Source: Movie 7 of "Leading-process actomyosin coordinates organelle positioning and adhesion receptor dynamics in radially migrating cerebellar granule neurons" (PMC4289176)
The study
The authors culture cerebellar granule neurons from postnatal day 7 mice, which migrate along glial fibres in the dish, and film fluorescently labelled organelles, actin and adhesion receptors. They use drugs to test what part myosin II and F-actin dynamics play.

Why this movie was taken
It is one of the acute drug experiments on migrating neurons, here with 5 µM jasplakinolide, which hyperstabilises actin filaments. Green is GalNAcT2-YFP (Golgi apparatus); red is H2B-mCherry (nucleus, used to follow the cell body). Single panel, several cells in view, spinning disk confocal. The clock (h:min:s) runs from 00:00:00 to 00:47:06 over 24 frames, about 2 min apart. The paper describes filming for 24 min before adding drug and 36 min after, about 60 min in all; this clock is shorter, so the frame of drug addition is unsure. No drug label is visible in the two frames seen; identification rests on caption and file order. Scale bar 10 µm.

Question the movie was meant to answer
How do the Golgi and nucleus behave before and after jasplakinolide is added?

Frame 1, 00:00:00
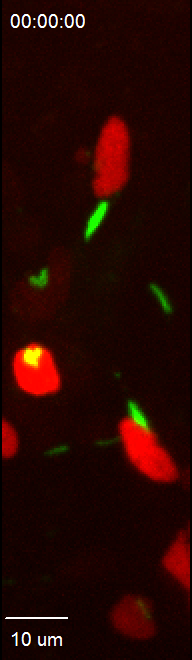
These are cerebellar granule neurons, small bipolar cells that crawl along glial fibres behind a leading process. Earlier work describes a two-step cycle: the centrosome and its associated Golgi move into the proximal leading process, then the nucleus follows. Actin filaments that turn over, pulled on by myosin II, are thought to supply much of the force. Jasplakinolide locks filaments in the polymerised state, so the experiment asks whether Golgi and nuclear advance needs actin to disassemble as well as assemble.

At the start, presumably before drug, the neurons are in different states. Two have elongated nuclei with GalNAcT2-YFP gathered into a spindle at one pole. In one, the Golgi is about 7 µm long and lies just beyond the nuclear tip, as expected when it has entered a narrow process; in the other it still abuts or overlaps the nucleus. These Golgi probably mark the leading side, though a single frame cannot show direction or movement. A rounder neuron carries a compact Golgi over its nucleus, and a dim neighbour has a bent one, so these cells may be less polarised or viewed along another axis. Several slender Golgi lack a clear nucleus, probably because those cells express little H2B-mCherry or their nuclei are out of focus.

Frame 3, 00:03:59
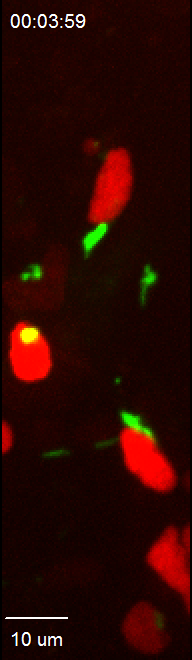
Two neurons with labelled nuclei are migrating toward their Golgi side, as expected for active, probably still untreated cells. In the uppermost neuron the nucleus travels roughly 4–5 µm, mostly in the second two minutes, while the Golgi ahead advances only about 3 µm. The nucleus therefore closes on the Golgi, which shortens and thickens, and its trailing end moves further than its front. That is the nuclear catch-up half of the two-step cycle; actomyosin contraction probably contributes, although these labels show no force.

The rounder neuron, which I called possibly less polarised, is in fact moving toward its Golgi pole: nucleus and Golgi shift about 3 µm together, and the nucleus lengthens and tapers at that end, perhaps squeezing into a narrow process.

The other elongated neuron makes no advance toward its Golgi, which spreads along the nuclear tip. A rod-shaped Golgi without a visible nucleus bends into a hook, then clumps with a tail, and travels nearly 4 µm as it does so. A third neuron, unlabelled in its nucleus, is therefore probably migrating too, with its Golgi remodelled within minutes.

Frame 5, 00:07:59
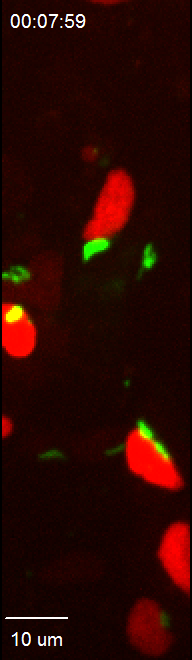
The uppermost neuron is still in nuclear catch-up, but its Golgi has nearly stopped leading. The nucleus advances about 2–3 µm, mostly in the last two minutes, while the Golgi's front tip moves less than 1 µm. The Golgi therefore shortens and turns across the nuclear front, and the nucleus tapers beside it. Probably the advancing nucleus presses into the Golgi in the narrow base of the process. Such stop-start motion shows how loosely the two organelles are coupled.

The rounder neuron moves differently: Golgi and nucleus travel together about 4 µm, roughly 1 µm/min, with the Golgi staying over the leading part of the nucleus. A long forward Golgi excursion is thus not needed for every nuclear advance.

In the lower elongated neuron, the Golgi slips back and spreads along one flank of the nucleus, which becomes wedge-shaped without advancing. This may be a pause or an early reorientation. Continued migration elsewhere fits untreated cells, though drug timing remains unknown.

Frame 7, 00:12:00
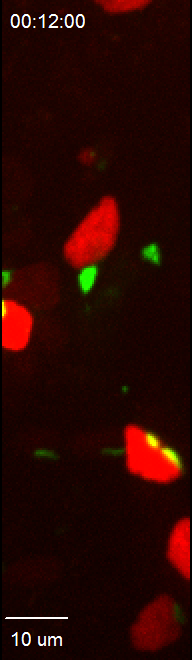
The uppermost neuron's Golgi has resumed its lead, after nearly stalling during nuclear catch-up. Its front tip advances about 5 µm, faster in the second two minutes, and the organelle swings from lying across the nuclear front to pointing along the migration path. The nucleus follows by about 4 µm, its rear moving more early and its front more late, so its leading end broadens. Renewed pull on the centrosome and Golgi is a probable cause. A nucleus pushing from behind is less likely to explain this alone, because the Golgi outpaces it.

In the stationary lower neuron, the Golgi forms two lobes and slides 2–3 µm further along the nuclear flank, away from its original pole. This could be the start of reorientation, but stationary granule neurons also shift their Golgi around the nucleus without migrating, as in the study's untreated control movie, and this cell body has not moved that way.

The rounder neuron's Golgi is leaving the field, while its nucleus shifts only about 1 µm. A dim neuron's nucleus stretches toward its Golgi. There is still no general arrest that would suggest jasplakinolide is acting.

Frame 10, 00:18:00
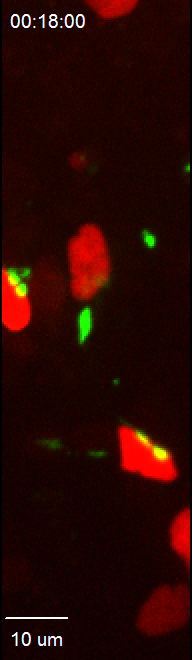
The uppermost neuron is still migrating, and its Golgi now separates from the nucleus, the clearest Golgi-leading phase so far. Over the first four minutes both move forward by about 3 µm and stay in contact. In the last two, the Golgi's front tip jumps 4–5 µm while the nuclear front advances about 2 µm, opening a gap of roughly 1 µm. The Golgi narrows and lengthens, probably drawn into the process by forward pull on the centrosome, while the nucleus turns to align with its path. Nuclear pushing cannot easily explain a Golgi that breaks contact.

The rounder neuron is still migrating too: its Golgi comes back into view along the leading edge of the nucleus, having advanced about 4 µm, and the nuclear front advances about 5 µm and the rear about 3 µm, so the nucleus stretches forward. Its path now brings it against the dim neighbour, whose bent Golgi lies beside it.

The lower neuron stays put with its Golgi on the flank, so reorientation remains unproven. Nothing yet suggests that jasplakinolide is blocking movement.

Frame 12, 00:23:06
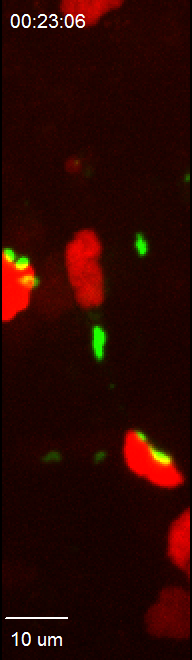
The uppermost neuron's Golgi pulls further ahead, but then both organelles pause. By 21:06 the Golgi has advanced about 2 µm, while the nuclear front has gained less than 1 µm, widening the gap from roughly 1 to 2.5 µm. Over the next two minutes both move less than 1 µm, no more than stationary neighbours drift. The nucleus narrows, and a notch begins on one flank, without catching up; forward traction on the centrosome and Golgi probably outlasts nuclear advance.

Imaging skips to a three-minute interval after 18:00, and this is the likely moment of jasplakinolide addition: out-of-focus haze steps up here. In the companion blebbistatin movie the clock skips after the same number of frames and the Golgi-channel background jumps, as expected for a drug whose aggregates fluoresce (PMC4886532). Stabilised actin could therefore explain the pause, although one brief stall occurred earlier.

The rounder neuron keeps migrating at its earlier pace. Its Golgi, now two lobes, advances over 3 µm, split between both intervals, and the nuclear front nearly 3 µm, while the rear gains only about 1.5 µm. It is pressing past the dim neighbour's Golgi. In the stationary lower neuron, the nucleus is now indented beside its Golgi, suggesting local compression.

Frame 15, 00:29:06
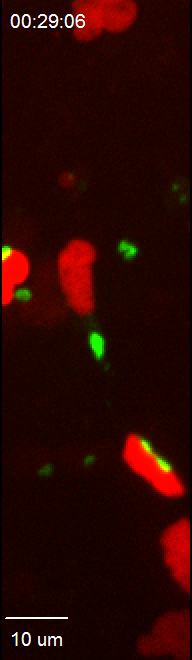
The uppermost neuron has essentially stopped: neither Golgi nor nucleus advances beyond the 1–2 µm drift shared by its neighbours. The gap between them holds at nearly 3 µm, and the Golgi shortens by about 1 µm as its rear moves up while its front tip stays still. The nucleus stays tapered toward the Golgi but does not catch up, and the notch in its rear third deepens, so both halves of the cycle are paused while the nucleus is still being shaped. This stall is longer than the earlier ones and begins at the likely drug addition, so it fits actin stabilised by jasplakinolide preventing contraction, though a natural pause remains possible.

The rounder neuron also slows. Its nucleus and Golgi shift about 2 µm toward the Golgi pole, mostly before 25:06, then barely move. A deep notch forms in its nucleus next to the dim neighbour's Golgi, which now lies outside it and drifts with the field; the nucleus was probably deformed in squeezing past that cell.

In the lower neuron, the Golgi evens out along a straighter nuclear flank without migration, so organelle remodelling continues.

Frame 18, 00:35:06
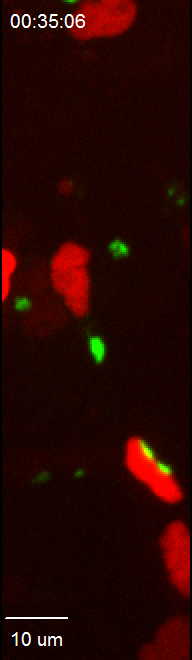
The uppermost neuron remains arrested with its Golgi parked ahead. Golgi and nucleus advance less than 1 µm, no more than the field drift, and the gap widens slightly, from nearly 3 to about 3.5 µm. This stall has now lasted roughly 14 minutes from the likely drug addition. Its length alone is not proof, since an untreated neuron in a companion movie held its nucleus nearly still for about 18 minutes before jumping forward; its timing makes jasplakinolide the more likely cause. The Golgi has not recoiled, so something, perhaps microtubules or stable actin, probably holds it in place. The nucleus is still being deformed: the notch on one flank sharpens into a crease and a shoulder forms on the other, while its front stays tapered. Some local force or confinement evidently persists without producing translocation.

The arrest is not complete everywhere. The rounder neuron keeps creeping toward its Golgi pole: its visible edge shifts about 2 µm in six minutes, roughly half its earlier speed, as its Golgi leaves the field, while the dim neighbour's Golgi does not follow. The drug's effect probably develops at different rates in different cells. In the lower neuron, the Golgi's two lobes become a little more distinct, without migration.

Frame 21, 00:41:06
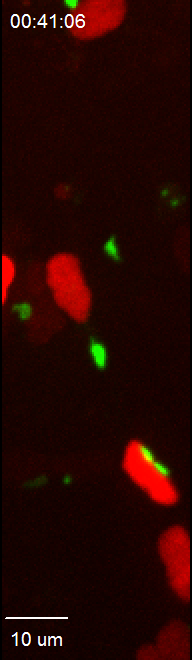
The uppermost neuron still makes little net progress, but its nucleus is not frozen. Until 39:06 nucleus and Golgi hardly exceed the field drift, and the gap peaks at about 4 µm at 37:06. Between 39:06 and 41:06 the nuclear rear rounds up and moves in by about 1 µm while the front gains only about half that, and the crease, still visible at 39:06, disappears. The gap to the Golgi falls back to about 3 µm, partly because the Golgi's rear draws out into a small tail toward the nucleus. Elastic recovery of a squeezed nucleus, or a turn of the nucleus out of its earlier plane, could explain this. Contraction behind the nucleus is less likely, because in granule neurons F-actin does not accumulate there (PMC7490296). Full nuclear catch-up has not resumed, so the arrest still fits stabilised actin.

The rounder neuron now slows almost to the drift, so less movement persists than in the previous interval. The lower neuron keeps its two-lobed Golgi on the flank. Golgi elsewhere still change shape: a clump becomes triangular, and a small dim one travels about 1.5 µm. If the drug is present, it does not block all organelle movement.

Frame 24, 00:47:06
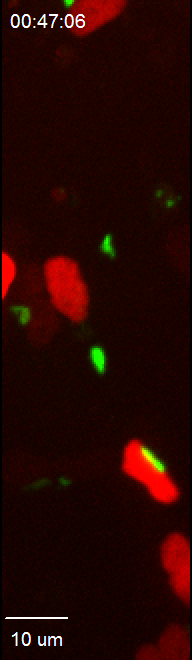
The uppermost neuron ends the movie arrested, about 26 minutes into a stall, with Golgi and nucleus uncoupled. The slight closing reported last time did not develop into catch-up. The Golgi withdraws its rear tail and becomes compact, while its front tip gains less than 1 µm, close to the field drift. The nuclear front stays put and the rear moves in about 0.5 µm, so the gap widens from about 3 to 4.5 µm, mostly before 45:06. The tail may have lost tension or been drawn into the Golgi body. Hyperstabilised actin probably blocks the contraction or remodelling needed for nuclear advance.

The rounder neuron has also essentially stopped. In the lower neuron, the Golgi's two lobes merge into a straight rod and the dent in the opposite nuclear flank deepens, without migration. Organelle shape therefore still changes while cell translocation is nearly absent. The arrest of neurons that were migrating in opposite directions is hard to explain as a chance pause of one cell, but without a vehicle-treated field the movie alone cannot prove the cause.

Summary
Granule neurons advance when the centrosome and Golgi move into the leading process and the nucleus follows; known work places a myosin II contraction centre in the proximal leading process (PMC7490296). Here the two organelles are loosely coupled. From 00:00 to about 21:00 the uppermost neuron advanced its nucleus and Golgi by about 17–18 µm. Its nucleus closed on the Golgi (to 07:59), the Golgi regained its lead (by 12:00), then broke contact (18:00). The rounder neuron travelled the opposite way, about 12 µm by 18:00, toward its own Golgi pole, with the Golgi staying over or beside the leading part of its nucleus. A Golgi without a visible nucleus moved nearly 10 µm by 15:59, probably in a third migrating cell. After about 21:00 the uppermost neuron stalled to 47:06, with its Golgi about 2.5–4.5 µm ahead. It shifted only 3–3.5 µm along its path in 26 minutes, within the uneven 2.5–5.5 µm creep shown by non-migrating neighbours. The rounder neuron kept its pace to about 23:00–25:00, crept on to about 35:00, then nearly stopped; the third Golgi also made little further headway. The lower neuron never migrated, but its Golgi slid from the nuclear pole to the flank by about 12:00 and stayed there. Golgi and nuclei kept changing shape throughout.

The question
Before the likely drug addition (00:00–18:00), Golgi and nuclei advance actively. Afterwards, the uppermost neuron arrests with its Golgi parked ahead and the rounder neuron slows to a stop over 15–20 minutes, as expected if hyperstabilised actin blocks the remodelling or contraction needed for advance. Addition is unmarked, but it probably falls in the longer interval between 18:00 and 21:06. Background haze steps up there, and the companion blebbistatin movie has the same skip after the same number of frames, with a jump in background fluorescence. That movie behaves alike: its nucleus advances about 12 µm before the skip and about 3 µm in the 26 minutes after. Addition at 24 min, as the paper describes, would follow the stall's onset, so some doubt remains. Natural pauses also occur: an untreated neuron in another movie of the study held its nucleus nearly still for about 18 minutes, then jumped 7 µm. With so few migrating cells and no vehicle control, jasplakinolide is a probable cause, not a proven one.

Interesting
1. The parked Golgi does not recoil toward the nucleus during the stall (23:06–47:06); the gap instead grows from under 3 to about 4.5 µm. Microtubules or stable actin may anchor it. The observation is fairly secure in one cell; the cause is a guess. Severing the region between the organelles by laser, or adding nocodazole during the arrest, would test it.

2. The stalled neuron's nucleus still changes shape: a notch seen from about 21:00–23:00 deepens to a crease by 35:06 and vanishes between 39:06 and 41:06, as the nuclear rear rounds up. Elastic recovery, residual tension or rotation out of the focal plane could explain this. I am moderately sure the change is real. Three-dimensional imaging with a lamin marker, with and without blebbistatin after jasplakinolide, would separate these.

3. The lower neuron's Golgi shifts about 5–6 µm relative to its nucleus by 12:00, then less than about 2 µm in the remaining 35 minutes. The cell may have begun to reorient, or this may be the Golgi wandering also seen in the study's untreated stationary neuron. The Golgi settled before the likely drug addition, so its stillness afterwards cannot simply be credited to jasplakinolide. Longer untreated filming with centrosome and membrane markers would show whether a new leading process forms on that side.

